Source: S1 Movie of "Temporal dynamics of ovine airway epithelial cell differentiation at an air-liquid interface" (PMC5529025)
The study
The authors take epithelial cells from the tracheae of freshly slaughtered sheep, grow them on porous membrane inserts, then remove the medium above them so the upper surface meets air (air-liquid interface, ALI; day 0) and they are fed only from below. They follow the cultures for six weeks, mostly in fixed samples, to see how far they come to resemble airway lining, which in the animal includes ciliated and mucus-producing cells.

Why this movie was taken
It is a view of a living, unfixed culture, at day 14 post-ALI. Single panel, bright-field, Leica DMi1 inverted microscope; for such imaging the cells were grown on transparent, low pore density inserts. There is no stain or fluorescent marker, so colours and shading are optical only, and no infection or drug treatment is mentioned. The paper calls the clear globules on the cell surface mucus; the dark area at lower left is not identified. Frame interval, playback speed and scale are not given.

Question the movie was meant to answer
What, if anything, moves at the surface of the living culture, where, and in what manner?

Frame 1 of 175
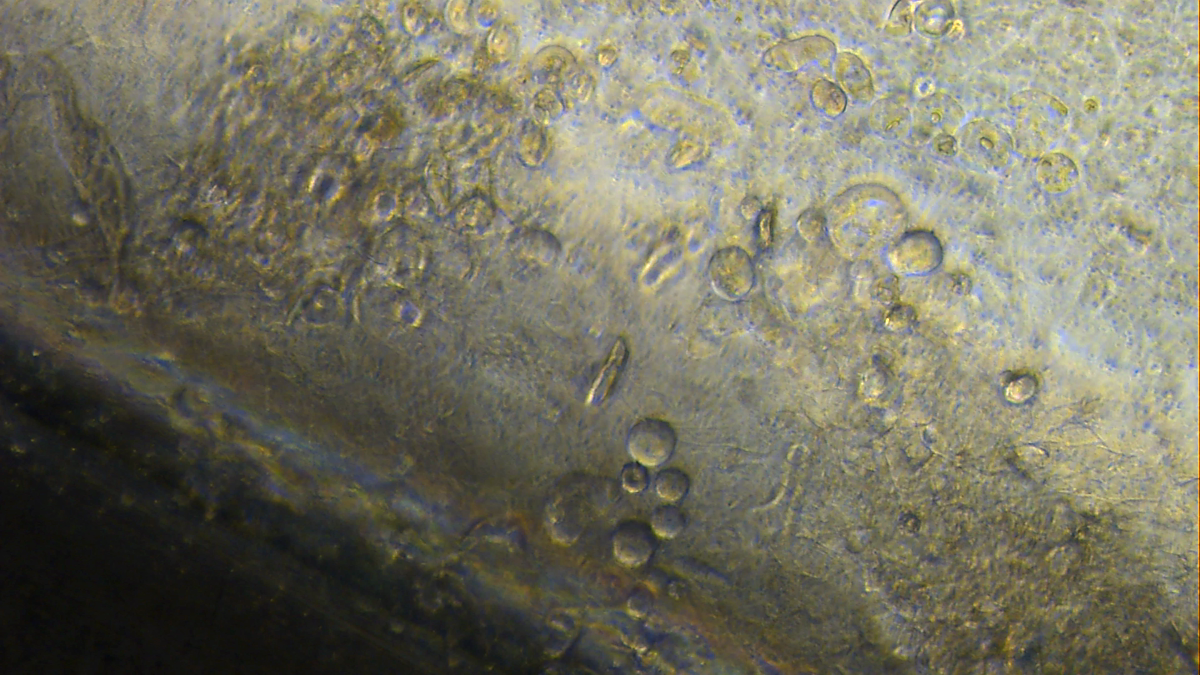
The culture is a sheet of sheep tracheal epithelium rebuilding an airway lining, two weeks after its upper surface was exposed to air. In airway cultures generally, basal cells anchored to the membrane divide and give rise to secretory cells, which release mucins that swell into gel, and to ciliated cells, whose apical cilia are driven by dynein sliding microtubules against one another. Cilia beating in coordination push mucus along; in the animal this carries trapped particles out of the trachea.

The movie asks whether this living surface moves, and how: local flicker would suggest beating cilia, while globules travelling or circling together would suggest organised flow. Drift of the whole field would say nothing about the cells.

At this moment the sheet appears continuous but uneven, with coarse, granular patches beside smoother ones, probably reflecting differences in thickness and focus. Clear, rounded globules of many sizes, singly and in clusters, fit the authors' reading of mucus and suggest that secretion is under way, although some grainy ones could be shed cells. The slender refractile bodies are unidentified, perhaps debris or stretched mucus. Individual cilia cannot be resolved, and a single unstained frame cannot show beating, so ciliary function remains open.

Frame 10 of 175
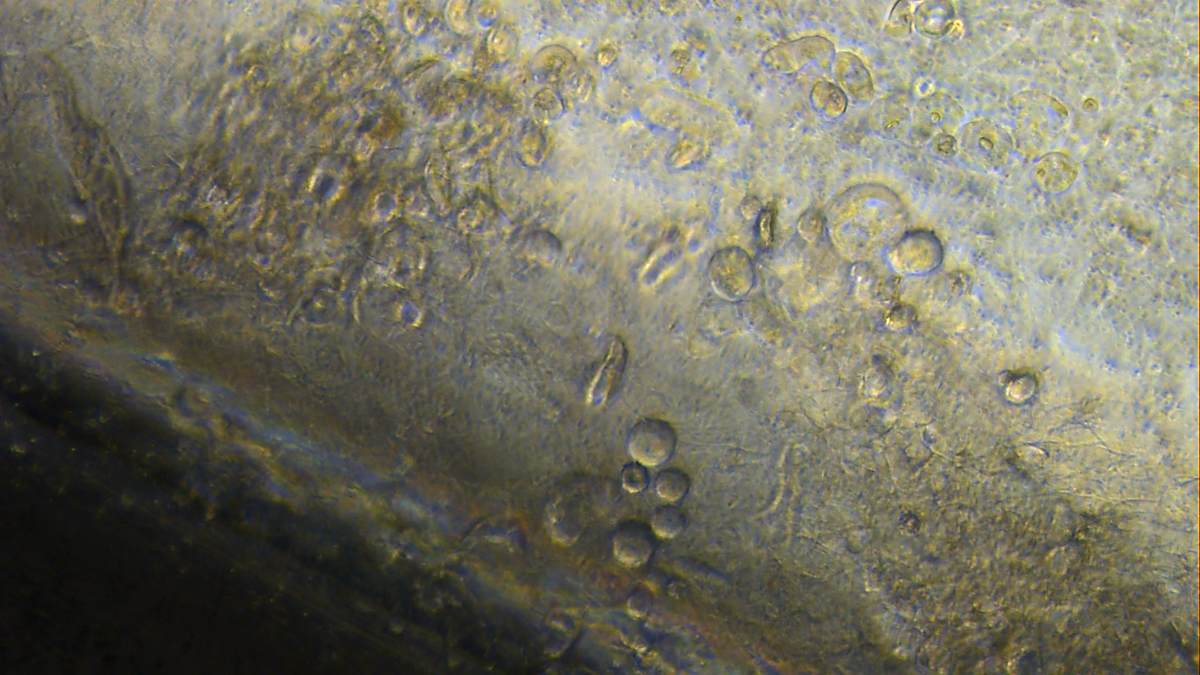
Local forces are already turning material on this surface, while most of its mucus stays put. A lone grainy globule far from the dark edge rotates counterclockwise in place by roughly an eighth of a turn: the dark and pale marks inside it move round together, while its outline keeps its position. Marks that shift as a set show rigid rotation, which flicker or a change of focus would not produce. It may be a shed cell or a mucus globule with trapped material. Cilia beneath it, or its own if it is a ciliated cell, could turn it, and so could passive flow.

The globules of the tight cluster near the dark edge and the larger ones further into the sheet keep their positions and spacing, so the whole field is not drifting. They may be anchored in gel or stuck to the cells beneath; cilia can beat under or beside attached mucus without carrying it away.

The slender body above the tight cluster widens slightly, and the curved thread beside the cluster begins to swing. No cilium is resolved.

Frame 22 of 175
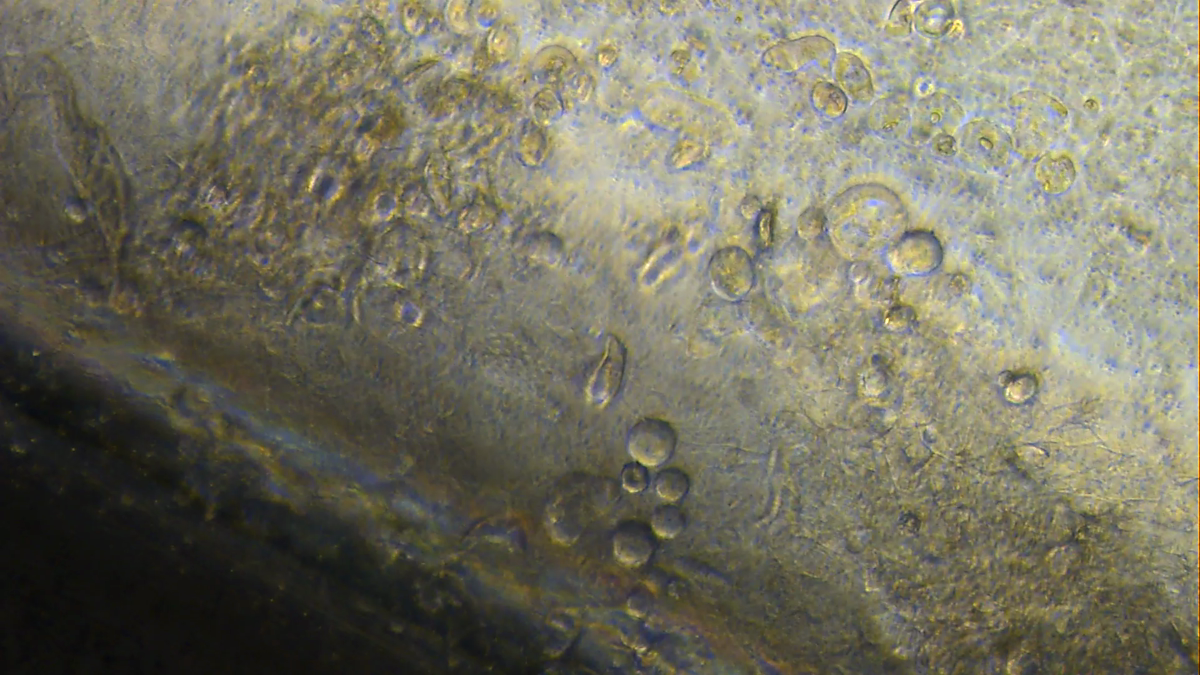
The surface is moving locally, while most of its mucus stays put. The pale thread beside the tight globule cluster bends steadily: its upper part swings toward the cluster and its curve straightens, while its lower end shifts much less. The adjacent globules hold their places, so this is not field drift.

A strand tethered near one end and nudged by surface fluid would behave this way, and beating cilia nearby could supply that push. Slow recoil of stretched mucus, or evaporation-driven flow, could look similar, and the thread's composition is unknown. Its gradual, one-way swing, about 20° since the start, is not itself a ciliary beat.

The lone grainy globule far from the dark edge keeps spinning counterclockwise, the same sense as the thread but faster. Recoil would not explain a globule that goes on turning, so a sustained drive is more likely there.

The slender body above the cluster also broadens without leaving its spot, probably rolling while attached. The larger globules remain in place, so there is still no organised transport of mucus.

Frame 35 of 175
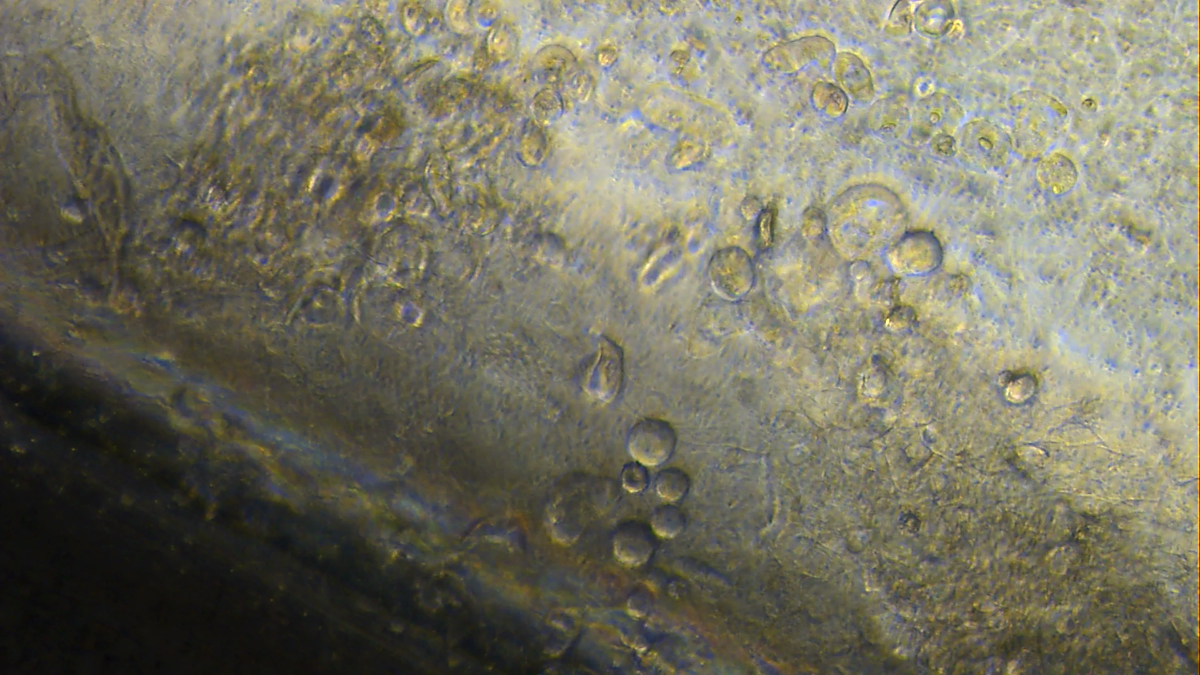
The surface layer is still being worked locally, with no net transport. The pale thread keeps turning the same way: its upper end moves further toward the globule cluster while its lower part bows slightly away. It has passed straight and begun to curve in the opposite sense. That weakens my earlier idea of slow recoil, since a relaxing strand would not be expected to bend past straight. It also suggests the thread pivots partway along its length rather than being held only at its lower end. Uneven fluid shear or tugging by attached mucus could do this. Cilia are a probable driver, but none are resolved.

The slender body above the cluster broadens step by step without travelling, which looks like a flattened flake or cell rolling about its long axis to expose a wider face. Two neighbouring objects turning in place, among globules that stay put, fit weak, local forces acting on tethered material. Neither shows a repeating cycle yet.

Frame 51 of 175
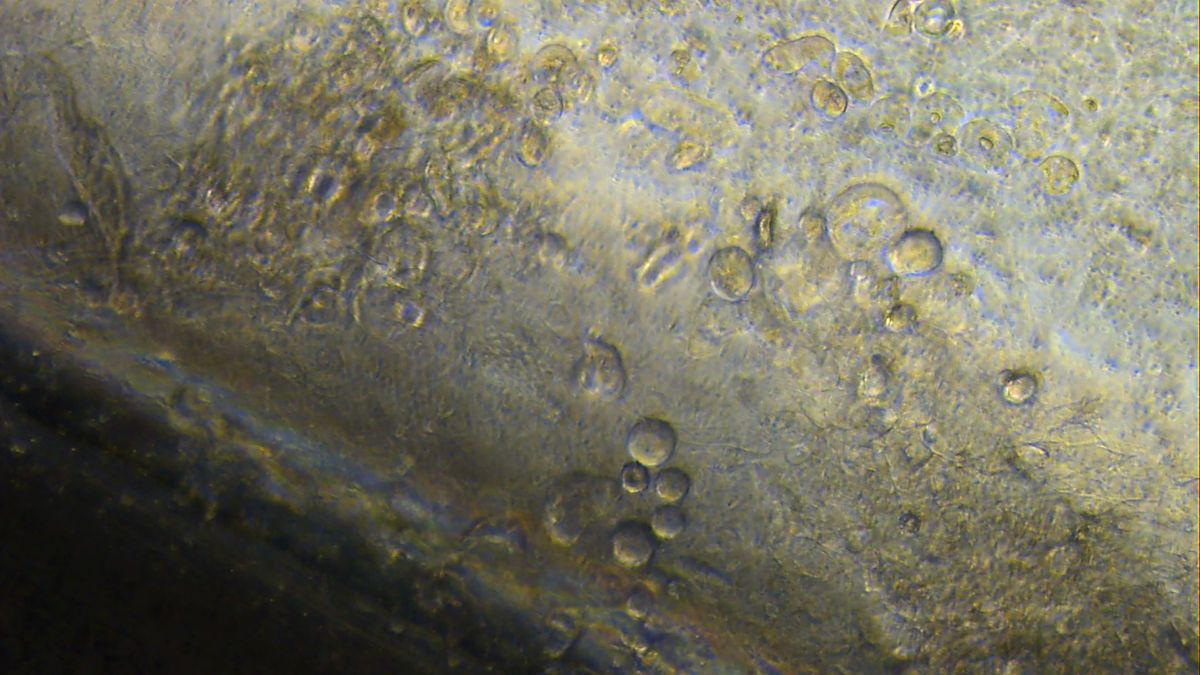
Local forces are still turning loosely held material on the epithelial surface without carrying it away. The body above the tight globule cluster goes from a teardrop with a sharp tip to a shorter, broader, rounded form, its narrow end shifting sideways while its base stays put. This fits continued rolling or tilting about an attachment, and the gradual change in one direction argues against simple flicker. My label "slender" no longer suits it: that was probably an edge-on view.

The pale thread goes on turning the same way, to about 50° from its starting angle, with its upper end moving toward the cluster and its lower part swinging away. Its bright line gives way to a fainter, darker one, so it has probably also tilted or rolled to another face; nothing shows it breaking, dissolving or being swept off. A strand that keeps turning past straight at a nearly even pace is being driven, not recoiling.

The mucus globules keep their places, so this is neither field drift nor bulk transport. Shear from cilia nearby remains a plausible driver, but passive fluid movement could also turn such objects, and no individual cilium is resolved.

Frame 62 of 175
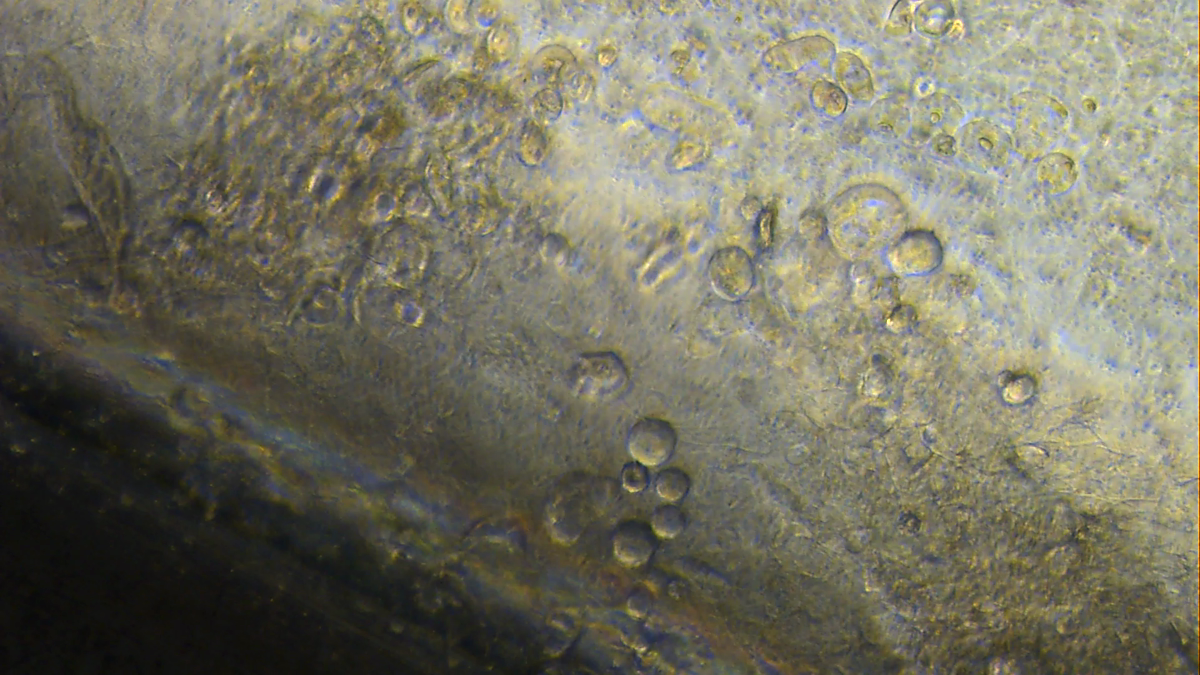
The surface is still turning loosely held material without moving the mucus around it. The body above the tight globule cluster loses the last of its upright tip and becomes low and broad, with a flat, angular upper edge and its longer axis now lying across its former one. It does this gradually and stays in place. My reading of a roll about the long axis now looks too simple, since the axis itself seems to have swung round, by turning within the surface plane, tumbling, or both.

Continued turning in place suggests a local torque, as when fluid flows faster past one side of an object than the other, or when cilia push on one side of it. Its angular outline and internal texture suggest a shed cell or flake rather than a clear mucus globule, but its identity is a guess. An active shape change cannot be excluded.

The thread beside the cluster has turned further the same way, to about 60° from its starting angle, and is now a straight, oblique, darker strand. It rotates about a point along its own length, as an object held near its middle in a local eddy would. The nearby globules hold their spacing, and cilia are still unresolved.

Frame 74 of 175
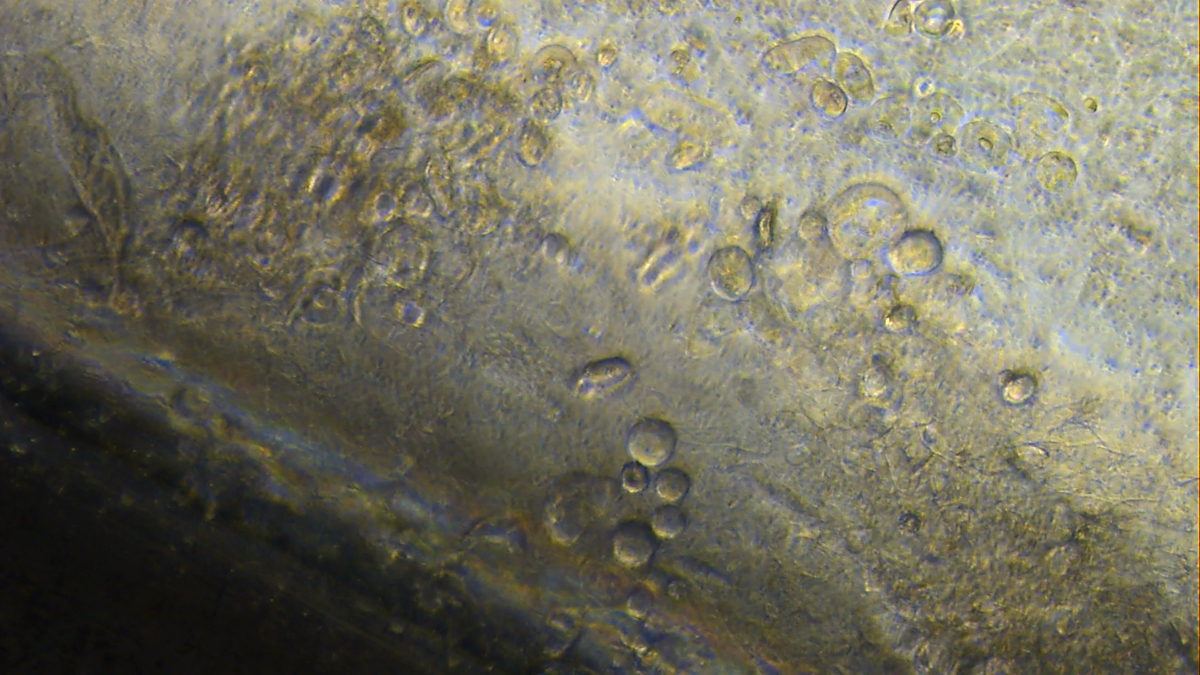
The loosely held body above the tight globule cluster is still being turned in place. Its angular upper edge rounds off and it narrows step by step into a slim capsule, lying obliquely with its far end slightly raised. Earlier it was slender and upright, then broad, and now it is slender again in a different orientation. That sequence is easier to explain by a flattened, fairly rigid body tumbling from edge to face to edge than by active contraction, though a shape change is not ruled out. Uneven fluid shear driven by cilia could turn it, or, if this is a shed ciliated cell, its own cilia could. Healthy ciliated airway spheroids are known to spin this way (PMC5364668). Passive flow remains possible.

The thread keeps turning too. At the limit of view, beside the coarse patch beyond it, a rounded mass that lay partly out of view pushes further in over fixed texture. The sheet beneath does not shift, so this is local travel of loose material, the first clear case I can follow.

The neighbouring globules and the larger group keep their spacing, so attached mucus is still not being carried.

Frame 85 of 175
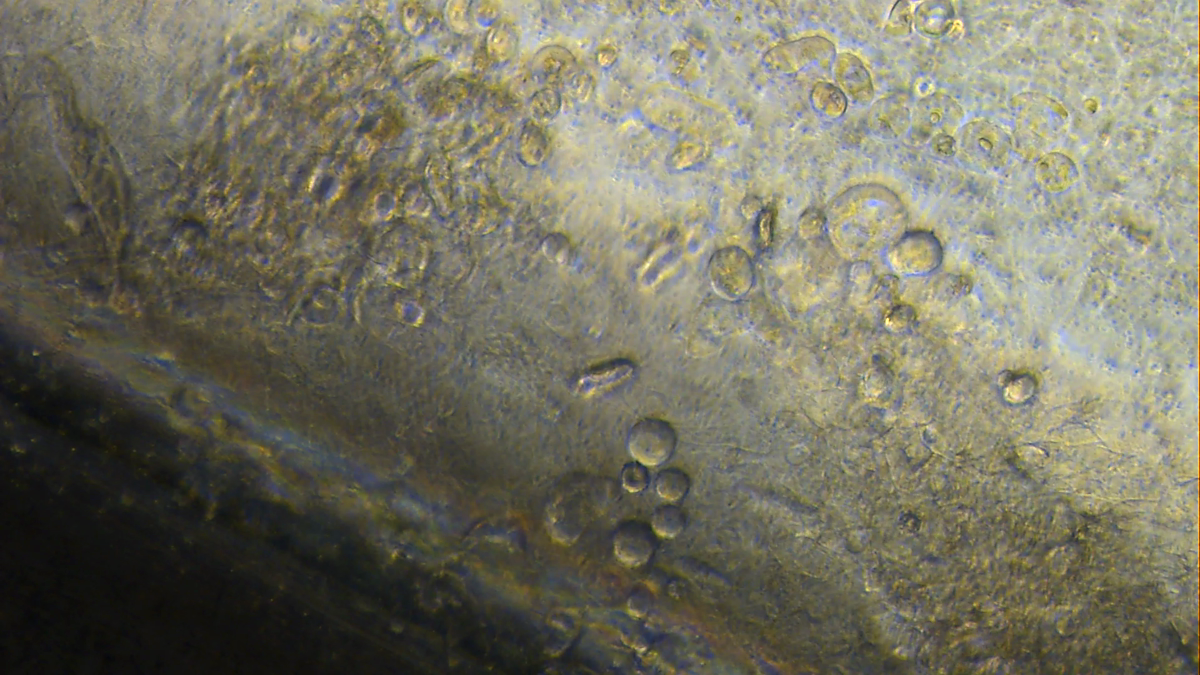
The body above the tight globule cluster is still turning in place, now almost edge-on. It thins from a capsule to a narrow, sharply outlined rod, while its length and oblique axis barely change. A flattened body rolling about its long axis would do this, and its earlier switch from slender to broad and back favours rolling over shrinkage.

Elsewhere the movie now shows a complete turn. The lone grainy globule far from the dark edge again presents the face it had at the start, so one rotation takes about 80 frames, without it leaving its place. Sustained spinning needs a steady torque.

The granular patch between the folded strand and the larger globules, and the surface around those globules, flicker rhythmically, repeating about every 2 to 2.5 frames, with a period that differs from patch to patch. The tight cluster and the smooth sheet beside it show no such rhythm, so lamp or camera flicker is unlikely. Beating cilia are the best explanation, though single cilia are not resolved and the true beat could be faster than these frames can follow. At the coarse patch beyond the thread, the rounded mass travels on along the margin.

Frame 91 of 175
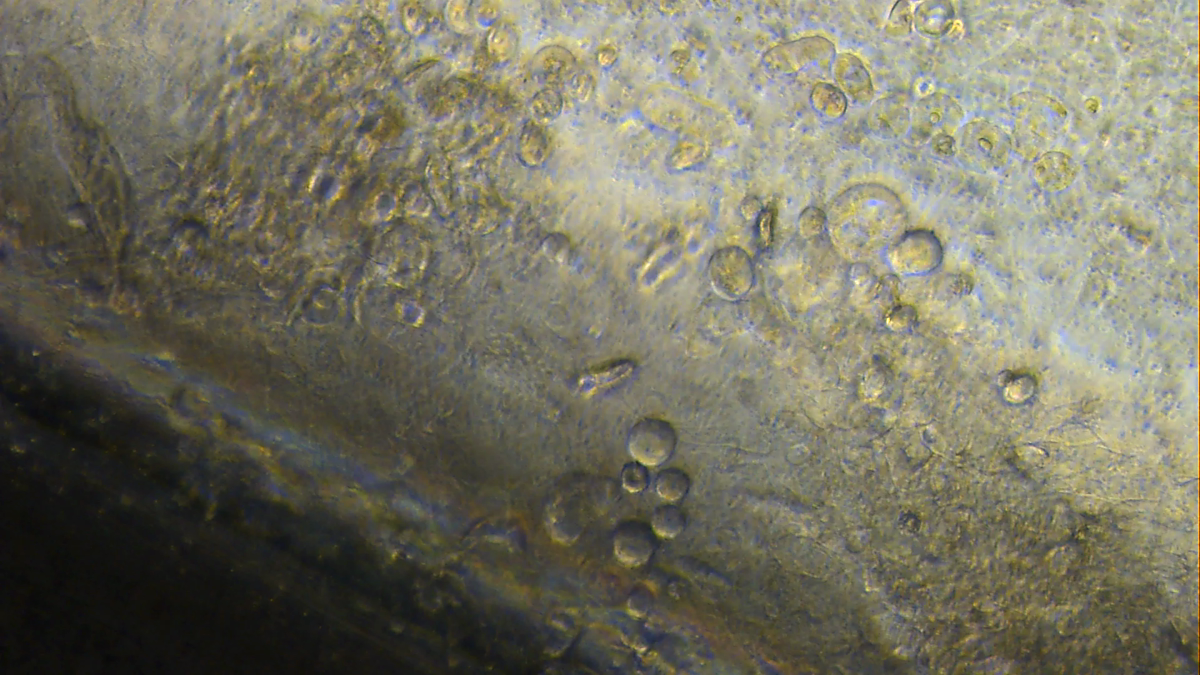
The loosely held body above the tight globule cluster has nearly paused in its edge-on pose. It keeps its place, length and oblique axis, and only its outline shifts a little. The pause belongs to this body and not to the whole surface: the thread beside the cluster keeps turning at much the same pace and now lies about 90° from its starting angle, and the lone grainy globule far from the dark edge keeps spinning.

That contrast is informative. In shear flow, free flattened particles are known to linger when aligned with the flow and turn faster when broadside, so uneven turning does not require the driving force to vary, and the steady thread suggests it has not. A tether reaching its limit would look much the same. A shed cell spun by its own cilia would probably turn more evenly, though this short pause cannot rule that out.

Beyond the folded strand, a blurred body begins to enter at the limit of view near the dark edge. The attached globules hold their spacing, while the granular patch keeps its rhythmic flicker, which fits beating cilia.

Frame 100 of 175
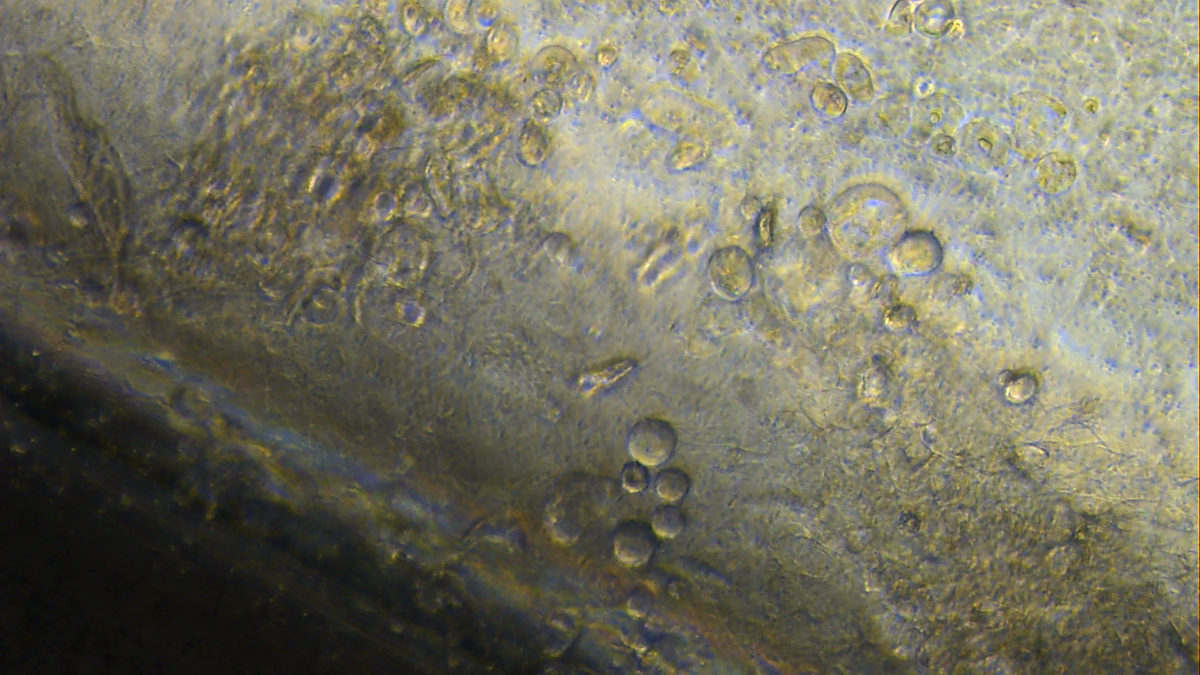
Loose material is now travelling at this surface. The blurred body beyond the folded strand moves in from the limit of view and away from the dark edge, while the strand and the small rounded body beside it keep their places. A body that shifts sideways past fixed neighbours is being carried, and not merely coming into focus.

The body above the tight globule cluster has turned only slightly since its near-pause. Its parallel-sided rod outline becomes a shallow wedge, so it is probably beginning to roll out of its edge-on pose. The thread beside the cluster turns on past horizontal alignment with its neighbours, unaffected by that pause.

The granular patch near the folded strand changes in fine texture, while its larger cells, folds and strands stay fixed. The flicker repeats about every 2 to 2.5 frames and its period varies between parts of the patch, as separately beating ciliated cells would produce. In airway cultures cilia typically beat about 9 to 18 times a second (PMC5364668, PMC5799192), so this rhythm may be a slower alias of the real beat. The attached mucus globules hold their spacing.

